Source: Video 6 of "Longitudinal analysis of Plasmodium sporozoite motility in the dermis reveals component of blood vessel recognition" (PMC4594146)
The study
The authors inject fluorescent Plasmodium berghei sporozoites, the malaria stage that mosquitoes deliver, into the ear skin of anaesthetised mice. They film them by spinning-disk intravital microscopy, and compare control parasites with two mutants altered in surface adhesion proteins.

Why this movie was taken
It shows one mutant, TRAP-VAL, together with blood vessels; matching movies show control and CSΔN parasites. TRAP-VAL carries mutations in the putative rhomboid-cleavage site of the surface protein TRAP. Sporozoites express mCherry (shown green). Vessel endothelium is labelled by intravenous anti-CD31 coupled to Alexa Fluor 647 (shown magenta). Single panel; 3–5 slices spanning 30–50 µm of depth are projected into one plane. Filming starts 10 min after injection into the skin; the printed clock (min:s) runs from 00:00 to 03:57, 131 frames, about 1.8 s apart on average. No scale bar; the methods give an imaged field of about 500 × 500 µm. Other green or hazy structures are not identified.

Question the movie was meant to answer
How do TRAP-VAL sporozoites move in the skin, and what do they do near and away from blood vessels?

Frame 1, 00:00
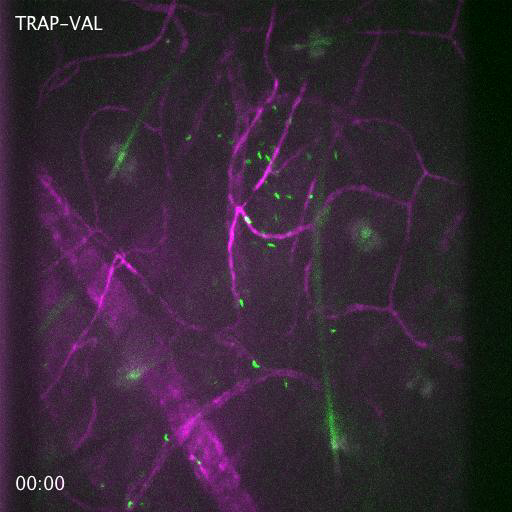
TRAP-VAL sporozoites lie in the dermis ten minutes after injection, amid the vessels they would need to enter to reach the liver. Anti-CD31 outlines the endothelium of a branching capillary network and of one much wider vessel, probably a venule. Roughly two dozen mCherry-expressing parasites appear as short rods or commas, most of them among the central capillaries, probably near where the inoculum was deposited.

From other work, sporozoites glide without changing shape much. TRAP, secreted at the front, grips the substrate outside and couples to an actin–myosin motor inside, which drives it rearward. Rhomboid-type cleavage within its membrane-spanning region then sheds TRAP and releases the grip. TRAP-VAL alters the putative cleavage site, so adhesions should form but let go poorly. The experiment asks whether such parasites can still move through tissue, and whether they engage vessels.

At this moment most parasites lie between vessels, while a few overlap endothelium, including one directly on a central capillary and others beside vessel walls. Because 30–50 µm of depth is flattened, overlap cannot distinguish a parasite inside a vessel from one above, below or against it. One frame also cannot separate gliding from stuck parasites; their displacement over the coming minutes will.

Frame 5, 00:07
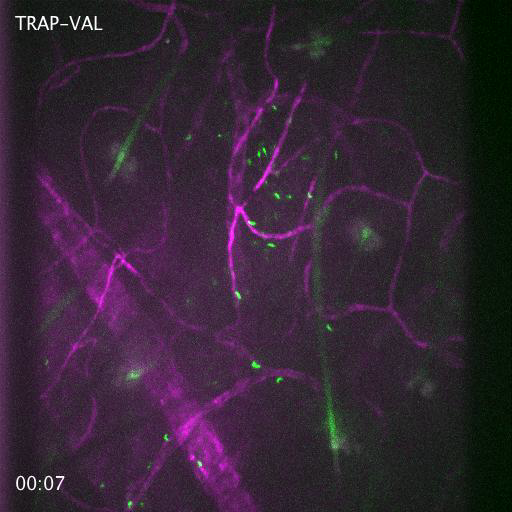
TRAP-VAL sporozoites can still glide, though within these seven seconds only some do. The parasite at the lower end of the bright central capillary advances up along it, and the one overlapping the neighbouring curved capillary slips along that vessel. Taking the field as about 500 µm, these move roughly 5–8 µm, close to 1 µm/s. That is far slower than capillary flow usually is, so active gliding is the likelier cause than being carried in blood.

Another parasite first points toward the lower branch vessel, then swings round and closes on its wall, ending curved beside it. Probably the wall deflects it or offers adhesion, but flattened depth leaves contact unproven.

Several others, including a bright one just above that same vessel, hold position relative to the endothelium. Poor TRAP release could anchor them, but pausing, damage or movement in depth would look the same. The mutation evidently does not abolish the motor's traction; whether it slows it requires the control movie.

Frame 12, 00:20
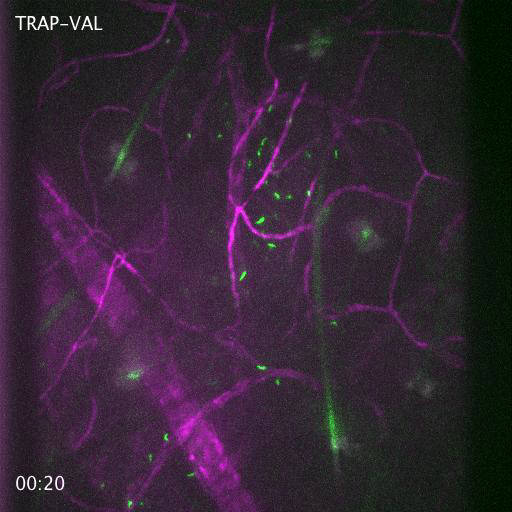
TRAP-VAL sporozoites now leave vessels as readily as they followed them. The parasite on the central capillary glides up along it until about 00:14, then veers out at an angle into the avascular dermis, covering roughly 20 µm in 13 s (about 1.5 µm/s). Its neighbour also comes off the curved capillary, more slowly, into the space inside the curve. Neither stalls visibly on leaving, so both were probably gliding along the outer surface, or just above or below it, rather than in the lumen. A third parasite, overlapping the wide vessel, slides to its edge at about 1 µm/s, again too slow for blood flow.

The parasite above the lower branch vessel, which I listed as holding position, now turns and shifts several micrometres toward the wall, so it was pausing rather than permanently anchored. These parasites must be releasing some adhesions, perhaps through residual TRAP cleavage or other proteases. Several others between the central capillaries still barely move.

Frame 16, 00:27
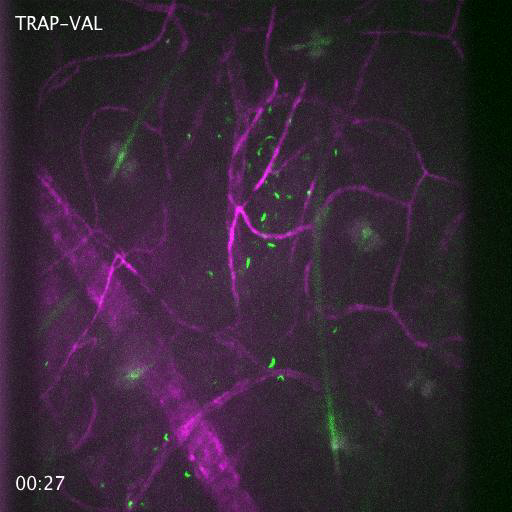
TRAP-VAL sporozoites now turn as well as advance, and the branch vessel's wall may be steering two of them. The one above that vessel runs toward it, then swings until it points nearly away, covering about 11 µm in 7 s (1.6 µm/s). The one beneath curls from a short rod into a tight hook at the wall, with little net movement. Both fit curved gliders meeting an obstacle, but sporozoites also turn without vessels, and flattened depth still hides contact.

The parasite that left the central capillary glides fastest, nearly 2 µm/s, and bends back to run roughly parallel with it, about 15 µm away, showing that fast gliding here does not require endothelial contact. Another, between the upper capillaries, sweeps over in an arc.

The parasite just below the curved capillary hardly moves. One left of the central capillary brightens while others dim, probably by moving through depth, so apparent disappearance need not mean vessel entry.

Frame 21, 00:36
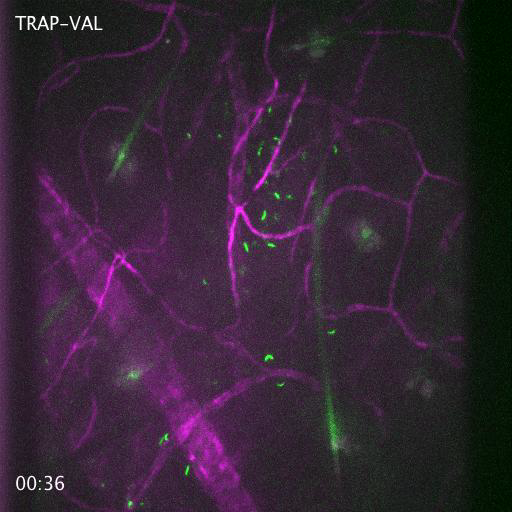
The two TRAP-VAL sporozoites beside the lower branch vessel are circling next to it rather than entering. The upper one keeps rotating in the same direction into an arch, with only about 7 µm of net displacement, as expected when a curved glider drives itself around a tight circle. The lower one opens from its hook and swings about 7 µm off the wall, to the far side of a circle roughly 8 µm wide, so the adhesion that held it at the wall was reversible. Some apparent bending may be tilt in the flattened view.

The parasite that left the central capillary keeps gliding alongside it at about 1.8 µm/s, without obvious pauses, then angles back toward it. TRAP turnover therefore still supports sustained gliding in this cell. The one left of that capillary swings through about half a circle some 10 µm across, fading and partly recovering, which suggests a loop tilted in depth.

The parasite just below the curved capillary remains in place while its neighbour glides past. Such differences within one mutant population suggest variable adhesion, activation or local tissue constraint, not a uniform block.

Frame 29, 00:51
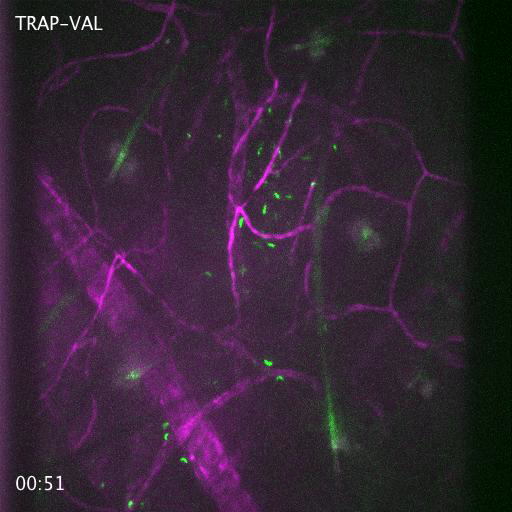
TRAP-VAL sporozoites keep returning to vessels as well as leaving them, and none visibly commits to entry. The glider beside the central capillary travels about 25 µm, at about 1.2 µm/s for the first 7 s and over 2 µm/s afterwards. It swings parallel to the endothelium and ends in the fork where the curved capillary branches. Chance turning could explain this as well as guidance by the vessel. The cell that had swept over in an arc reaches the straight capillary of the central group, creeps over it at about 0.7 µm/s from 00:42 to 00:49, then starts to come off the far side.

At the lower branch vessel, the lower parasite returns to the same arched pose at the wall at about 00:05, 00:27 and 00:49, so it completes one circle roughly every 22 s. Its upper neighbour circles the opposite way in this projection, and the one left of the central capillary also keeps circling. Adhesions must form and release repeatedly without carrying these cells far.

Near the wide vessel, an apparently forked parasite resolves into two separate cells. On the thin capillary beside the curved one, a parasite brightens late in the interval, probably through depth. The sporozoite below the curved capillary remains in place, now for 51 s, suggesting persistent adhesion, confinement or damage.

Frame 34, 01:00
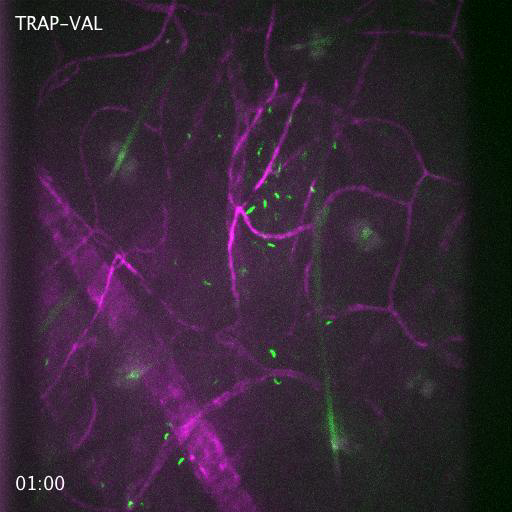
TRAP-VAL sporozoites cross the line of a vessel without being held by it. The glider in the fork turns toward the curved capillary, overlaps its endothelium at about 00:54–00:56 and emerges on the far side by 01:00, having covered about 15 µm at roughly 1.7 µm/s. It neither halts nor is swept away, so it probably passed just over or under the capillary rather than through its lumen.

The upper parasite at the lower branch vessel widens its loop: it pivots through about a right angle by 00:54, then slows, ending about 11 µm from its start and farther from the wall. Its partner stays at the wall, curling round again. A larger loop is not yet an escape, since a curved glider can still come back.

On the capillary near the hair-like structure, another parasite slides slowly along the vessel, about 0.7 µm/s, while dimming. This resembles gliding, but whether it is inside or outside is unresolved. The sporozoite below the curved capillary remains stationary.

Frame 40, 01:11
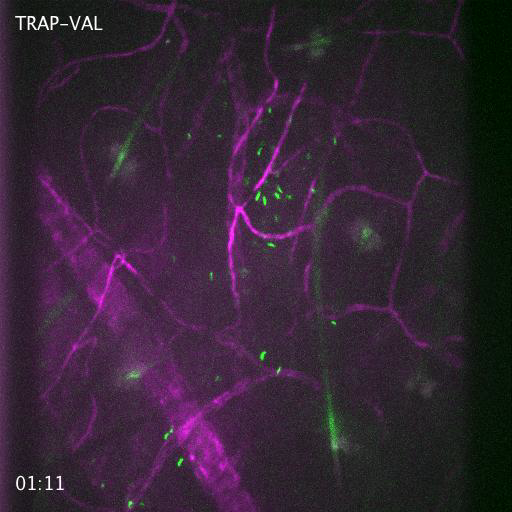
A TRAP-VAL sporozoite at the lower branch vessel shows that a circling parasite can move onto a vessel line. The lower parasite, which had circled beneath the wall, unfurls its hook, lurches about 5 µm onto the endothelium between 01:04 and 01:06, then barely advances while lying across it. Abrupt release of a lagging adhesion followed by renewed grip would fit this. It loses more than half its brightness as it slides on and then recovers, so a change in depth, passing over or under the vessel, is likely too. It is not swept off, so nothing here shows entry into flowing blood.

The upper partner continues its loop, arcing about 11 µm and now pointing back toward the wall.

The glider that crossed the curved capillary continues at about 1.5 µm/s, steering up into the group of slower parasites inside the curve, so crossing left its motility intact. The one left of the central capillary swings through nearly another half circle, ending about 9 µm away across its loop. The sporozoite below the curved capillary still does not move, though rotation and gliding continue around it.

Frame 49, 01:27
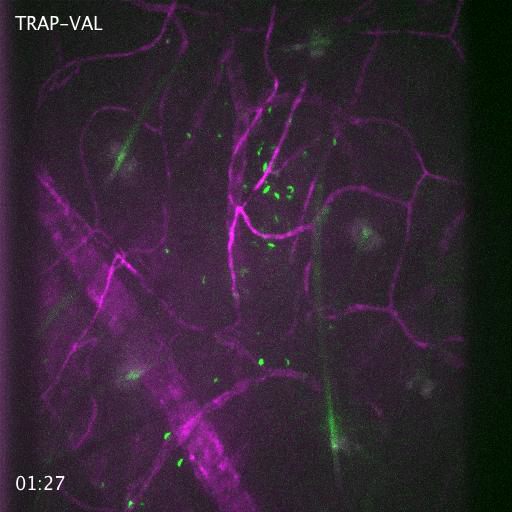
The TRAP-VAL sporozoite that crossed the curved capillary now runs along a second, straight capillary and comes off that one too. It reaches the vessel's lower end by 01:16, just after its fastest step, between 3 and 4 µm/s, then follows the endothelium and emerges beside the wall by 01:27, about 30 µm from its start. It keeps about 1.8 µm/s throughout, so this vessel does not measurably slow it. Steady gliding and exit argue against transport by blood, though a lumenal position cannot be excluded. The parasite that had left the curved capillary at the start follows more slowly, advancing about 12 µm toward the same vessel.

Inside the curve, two sporozoites converge and end as a ring-like outline, probably one curved around the other.

At the lower branch vessel, the hooked parasite finishes crossing: it clears the endothelium by 01:13 on the side opposite to where it began, and moves about 12 µm to join its partner's side. It most likely passed over or under the vessel. Its partner shrinks to a compact spot, from curling or tilting into depth.

At the lower end of the central capillary, a faint parasite settles against the endothelium by 01:27. The sporozoite below the curved capillary still has not moved.

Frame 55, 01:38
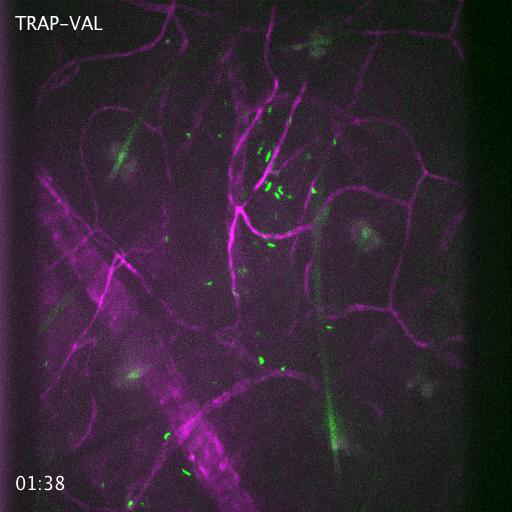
A TRAP-VAL sporozoite brightens again directly on the thin capillary beside the curved one, between about 01:31 and 01:33. It first lies across the endothelium, then swings to lie along it, shifting only about 5 µm by 01:38. A parasite had looped over this same stretch earlier, and a faint signal persisted just beside the wall after it dimmed near 01:20. So it is probably that cell rising from depth again rather than one delivered by blood, and it turns slowly in place instead of being carried on.

The parasite that came off the straight capillary continues beside it for about 11 µm, near 1 µm/s, while its follower nearly stalls. The glider therefore slows after leaving the endothelium, not while on it. The ring-like outline separates, confirming two cells; one creeps about 9 µm toward a neighbour.

The faint parasite at the lower end of the central capillary brightens, bends along the vessel and stays put. At the lower branch vessel, the hooked parasite returns about 8 µm to the wall it crossed. Beside the wide vessel, another barely moves at first, then straightens and glides toward its edge, as expected if lagging adhesions finally released. The sporozoite below the curved capillary remains fixed.

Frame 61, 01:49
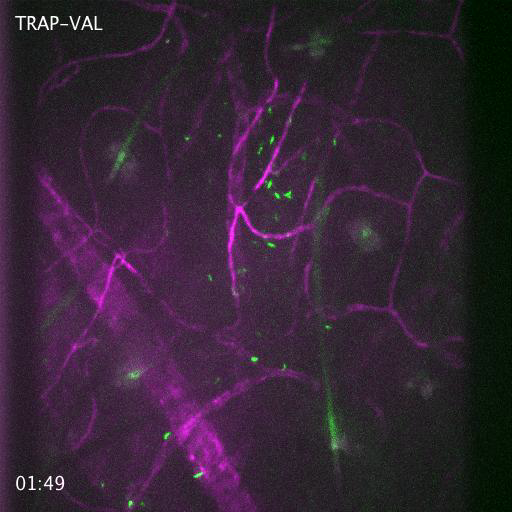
A TRAP-VAL sporozoite leaves the thin capillary without visibly joining the bloodstream. The cell that had turned there stays bright until 01:40 and then dims abruptly by 01:42, but a faint remnant persists a few micrometres off the endothelium and moves about 10 µm by 01:49. It is therefore still gliding near the limit of the sampled depth rather than being carried off.

The parasite travelling beside the straight capillary keeps going for about 17 µm at roughly 1.5 µm/s, without a clear pause. Repeated adhesion and release thus still sustain persistent gliding. Below it, one cell moves onto a neighbour, making a forked outline that is probably two parasites.

Near the wide vessel, another turns as it advances about 12 µm and now overlaps the vessel's edge; entry is not shown. At the lower branch vessel, the hooked parasite straightens and slides off the wall at only about 0.6 µm/s. The parasite at the lower end of the central capillary and the one below the curved capillary both remain fixed.

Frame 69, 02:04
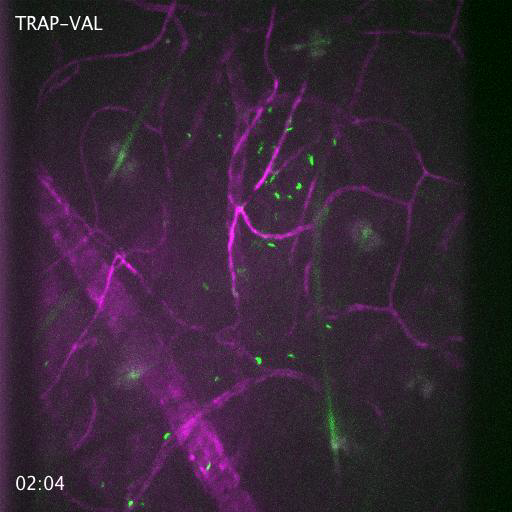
TRAP-VAL sporozoites now reach endothelium at several places, still without any visible loss into the blood. The parasite that had been travelling beside the straight capillary swings back toward it at about 1.5 µm/s and lies across it by 02:02, crossing without stopping at between 1 and 2 µm/s. At the wide vessel, another advances about 13 µm from the edge to well within the vessel's outline. At under 1 µm/s, it is probably gliding over or under the vessel, although crawling against its inner wall cannot be excluded.

The cell that dimmed off the thin capillary resurfaces near that vessel's upper end by 01:51: the faint remnant leads straight to it. It brightens and glides roughly 17 µm away at about 1.4 µm/s. Its disappearance was thus a dive, not blood entry.

The forked outline separates after 01:55, confirming two cells, as one glides off. At the lower branch vessel, the hooked parasite leaves the wall by about 12 µm, mostly before 01:58, while its partner barely travels. The sporozoite below the curved capillary stays fixed, so long arrest and active motility continue to coexist.

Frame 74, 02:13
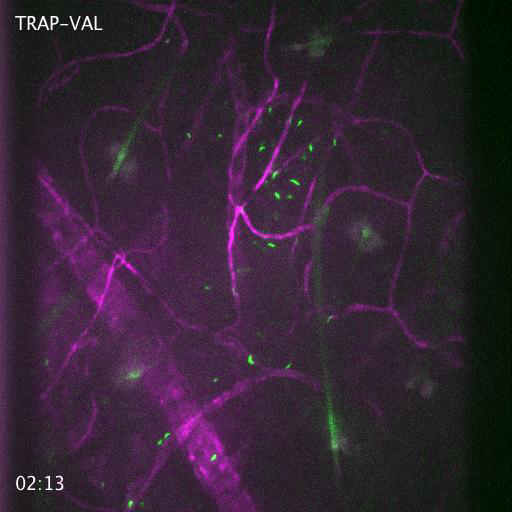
The TRAP-VAL sporozoite lying across the straight capillary now pulls clear of it, again without entering the blood. It leaves on the far side toward the neighbouring dermis, covering about 12 µm at a fairly steady 1.4 µm/s, so whatever grip it had on that vessel was brief. The parasite within the wide vessel's outline advances about 10 µm, mostly before 02:09, then slows. It is still not carried off, so gliding above, below or along the wall remains likelier than floating in blood.

At the lower branch vessel, the parasite that had moved off the wall turns back and ends close beside it, about 11 µm from where it was. Its brighter partner pivots and shifts about 8 µm, so looping still gives little dispersal.

Inside the curved capillary, a compact parasite opens into a rod by 02:09, from uncurling or tilting. The cell that resurfaced beside the thin capillary glides another 13 µm into the dermis at about 1.4 µm/s. Beside the wide vessel, one outline becomes two spots, suggesting a second parasite has separated or surfaced. Where the curved capillary forks, a faint parasite comes to lie on the endothelium. The sporozoite below the curved capillary stays fixed.

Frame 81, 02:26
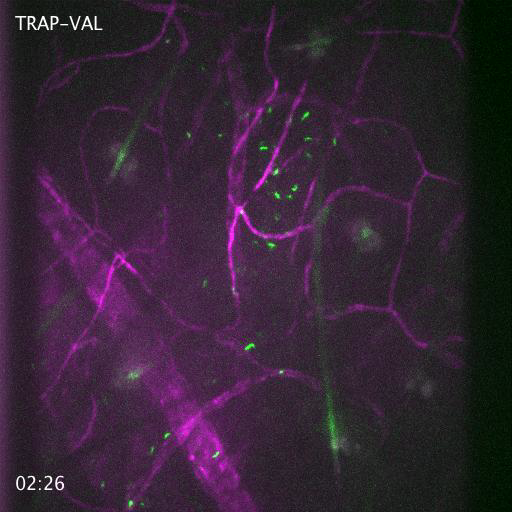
A TRAP-VAL sporozoite glides onto the end of the capillary on the far side of the hair-like structure and then gives an ambiguous exit. It brightens, shortens to a compact spot by 02:19, fades by 02:22 and is no longer evident by 02:24, without moving along the vessel. Tilting and diving below the sampled depth explains this best. Vessel entry is possible, but neither wall crossing nor transport in flow is visible. Where the curved capillary forks, the parasite on the endothelium brightens as a compact spot and stays there, perhaps standing end-on.

At the lower branch vessel, the two partners diverge. The brighter one glides about 13 µm from the wall at roughly 1.4 µm/s, then hooks over after 02:22, while the other reaches the endothelium and pauses there, compact and dimmer.

Beside the wide vessel, one parasite pulls about 11 µm from its stationary neighbour, confirming two cells. The one overlapping that vessel turns with little travel, so it is still not carried by flow. The glider that crossed the straight capillary covers about 9 µm more and stops, so even the most persistent mover arrests at times. Inside the curved capillary, another pivots through about a right angle almost in place. The sporozoite below the curve stays fixed.

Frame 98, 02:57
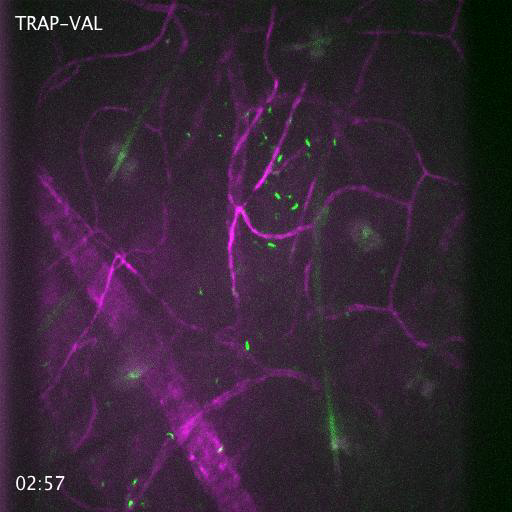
A TRAP-VAL sporozoite on the fork of the curved capillary gives the most suggestive loss so far. It loses about 40% of its brightness between 02:39 and 02:41 while its neighbours stay steady, and the remnant fades over the next 15 s. Blood entry is possible, but so is a dive; no transport along the vessel is seen. On the capillary beyond the hair-like structure, another surfaces by 02:41, just where one had faded by 02:24, dims by 02:46, and a faint signal lies about 12 µm farther along by 02:57. If this is the same cell, it moved through depth rather than flow.

The cell left of the central capillary is still circling, about 10 µm across and roughly every 27 s since 00:27. The one that came from the thin capillary now circles too. Near the wide vessel, one glides about 36 µm alongside a narrower vessel at 1.2 µm/s. Inside the curved capillary, another hooks over around 02:41, then reverses past its stationary neighbours at about 1.6 µm/s. The long-distance glider restarts at 02:41 and fades by 02:53 after about 18 µm.

At the lower branch vessel, the brighter partner pivots until 02:46, then rests. The other glides about 15 µm along the endothelium, hooks beneath it and back, then fades at the wall. The sporozoite below the curve stays fixed.

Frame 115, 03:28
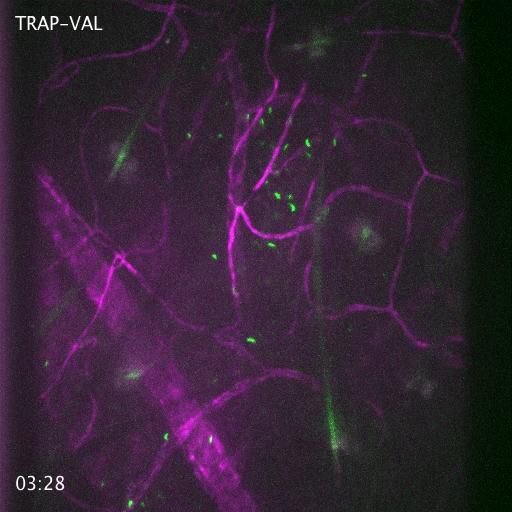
A TRAP-VAL sporozoite inside the curved capillary now makes a complete U-turn short of the endothelium. It glides about 20 µm toward the wall, folds into a hook around 03:13 roughly 10 µm away, and returns almost to its start, at about 1.4 µm/s both ways. Its adhesions must therefore release often enough to permit reversal; intrinsic curvature or a tissue obstacle could cause the turn without vessel contact. Beside the wide vessel, a parasite that had scarcely moved since the start drives round one tight loop and is back where it was by about 03:13, so long arrest need not mean death.

Left of the central capillary, the circling cell converts to steady travel, covering about 37 µm at 1.2 µm/s and approaching that vessel. Higher up, a cell surfaces by 03:04 about 12 µm ahead of where the long-distance glider faded, on the same heading, so it is probably that glider. It travels about 35 µm, dims, and ends over a thin capillary. On the central group's straight capillary, one fades and a similar cell reappears some 13 µm farther along, more consistent with depth than blood transport.

Within the wide vessel's outline, one advances about 14 µm, curls, then stays put from 03:17, unmoved by flow. The bright cell near the lower branch mostly pivots, and the sporozoite below the curve remains fixed.

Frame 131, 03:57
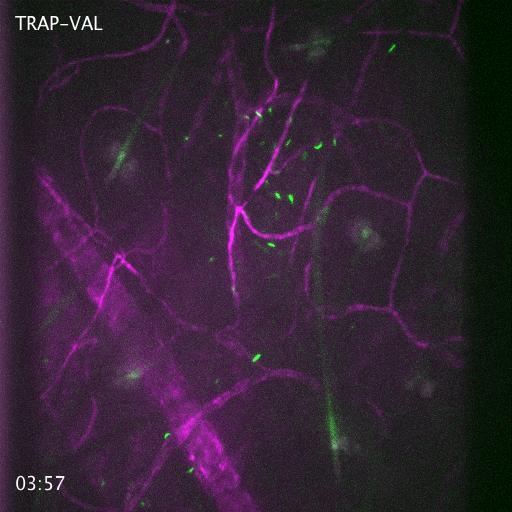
TRAP-VAL sporozoites end the movie still gliding, and still leaving vessels rather than visibly entering blood. The one that had stopped within the wide vessel's outline restarts near 03:31, dims partway, and reaches the vessel's edge about 37 µm away. It has now passed into and out of that outline at roughly 1.3 µm/s, close to where it began, which fits gliding over or under the vessel, although travel within its wall cannot be excluded.

The probable long-distance glider leaves the thin capillary it had reached and crosses nearly 40 µm of dermis, at 1–2 µm/s until 03:48 and slower afterwards. The cell approaching the central capillary stops about 15 µm short, dims by 03:33 as it turns, and curves back the way it came. On the narrow vessel below the wide one, a bright parasite that had held position since the start begins to move near 03:37 and glides out at the field's edge by about 03:46, so its arrest was reversible.

At the lower branch vessel, the bright parasite pivots, then advances about 12 µm toward the wall after 03:48. The U-turner loops again beside its neighbours. The cell below the curve never moved.

Altered TRAP thus permits motility and vessel contact here, with frequent looping and arrest; only matched controls can show whether speed, circling or entry is impaired.

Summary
Sporozoites glide when TRAP, gripping tissue outside, is pulled rearward by the actin–myosin motor and then released by cleavage, as known from other work. TRAP-VAL severely impairs that cleavage but leaves a residue, and on glass these mutants averaged about 0.5 µm/s against about 2 µm/s for controls [PMC3406075]. Here the best movers still reach 1–2 µm/s, so at least some adhesions turn over.

At 00:00 most parasites lie among the central capillaries. One glider leaves a capillary by 00:20, crosses the curved capillary at 00:54–01:00, follows a straight capillary at 01:16–01:27, crosses it again near 02:02, rests near 02:30 and is probably the cell in open dermis at 03:57, almost 300 µm from its start. Most others stay local. Several circle, one turn per 22–27 s: a cell beside the lower branch vessel, which then crosses that vessel (01:04–01:15), and one left of the central capillary until about 03:00. The bright cell at the lower branch vessel turns repeatedly yet ends about 7 µm from its start. Some barely move. No parasite is visibly swept away in blood.

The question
This movie answers the question partly. Away from vessels, TRAP-VAL sporozoites glide, circle, reverse, pause or stay fixed (00:27, 03:28, 03:57). Near vessels, they slide along, lie across, cross, turn beside, and leave the endothelium (00:20, 01:00, 01:15, 01:27, 02:13). Entry is not shown. Projection over 30–50 µm cannot separate inside from outside. The cell that dimmed at 01:42 resurfaced at 01:51, so fading often means depth; losses at 02:24, at the capillary fork at 02:41 and at the lower branch vessel by 02:57 remain ambiguous. The bright parasite on the narrow vessel below the wide one glides out of the field by 03:46.

Measured the same way, moving parasites are slower here than in the matched control movie (median about 0.8 against 1.1 µm/s; fastest twentieth above 1.8 against 2.7), and the control–TRAP-VAL overlay movie agrees. Paths of moving cells over 30 s are about equally curved in both, so looping is not clearly a mutant trait. With one or two movies each, this is suggestive only. Whether vessel engagement or entry is impaired is not settled here.

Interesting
1. *Active but confined.* Circling cells move steadily with little net travel, perhaps from intrinsic curvature, because one adhesion releases late, or because matrix pens them in. The confinement is clear, the cause a guess. Traction imaging in gels of defined pore size, comparing control and TRAP-VAL, would help.

2. *Arrest, sometimes reversible.* The cell below the curved capillary and one inside the curve never travel, but one beside the wide vessel makes a single loop near 03:00 and another departs after over three minutes. Arrested cells could be tightly adherent, unactivated, injured or held by tissue. I am confident of the arrest, not of the reason. A viability dye, calcium reporter and longer filming would separate these, with controls giving the baseline frequency.

3. *Variable behaviour at endothelium.* In other work, sporozoites often slow at vessels before entering them [PMC10205706]. Here the fastest glider crosses and follows capillaries at 1.5–2 µm/s without slowing, whereas one creeps over a capillary at about 0.7 µm/s (00:42–00:49) and another settles at a capillary's end from 01:27 to the finish. Confidence in any rule is low. Three-dimensional tracking of speed against distance to the wall, with a lumen dye, would test it.

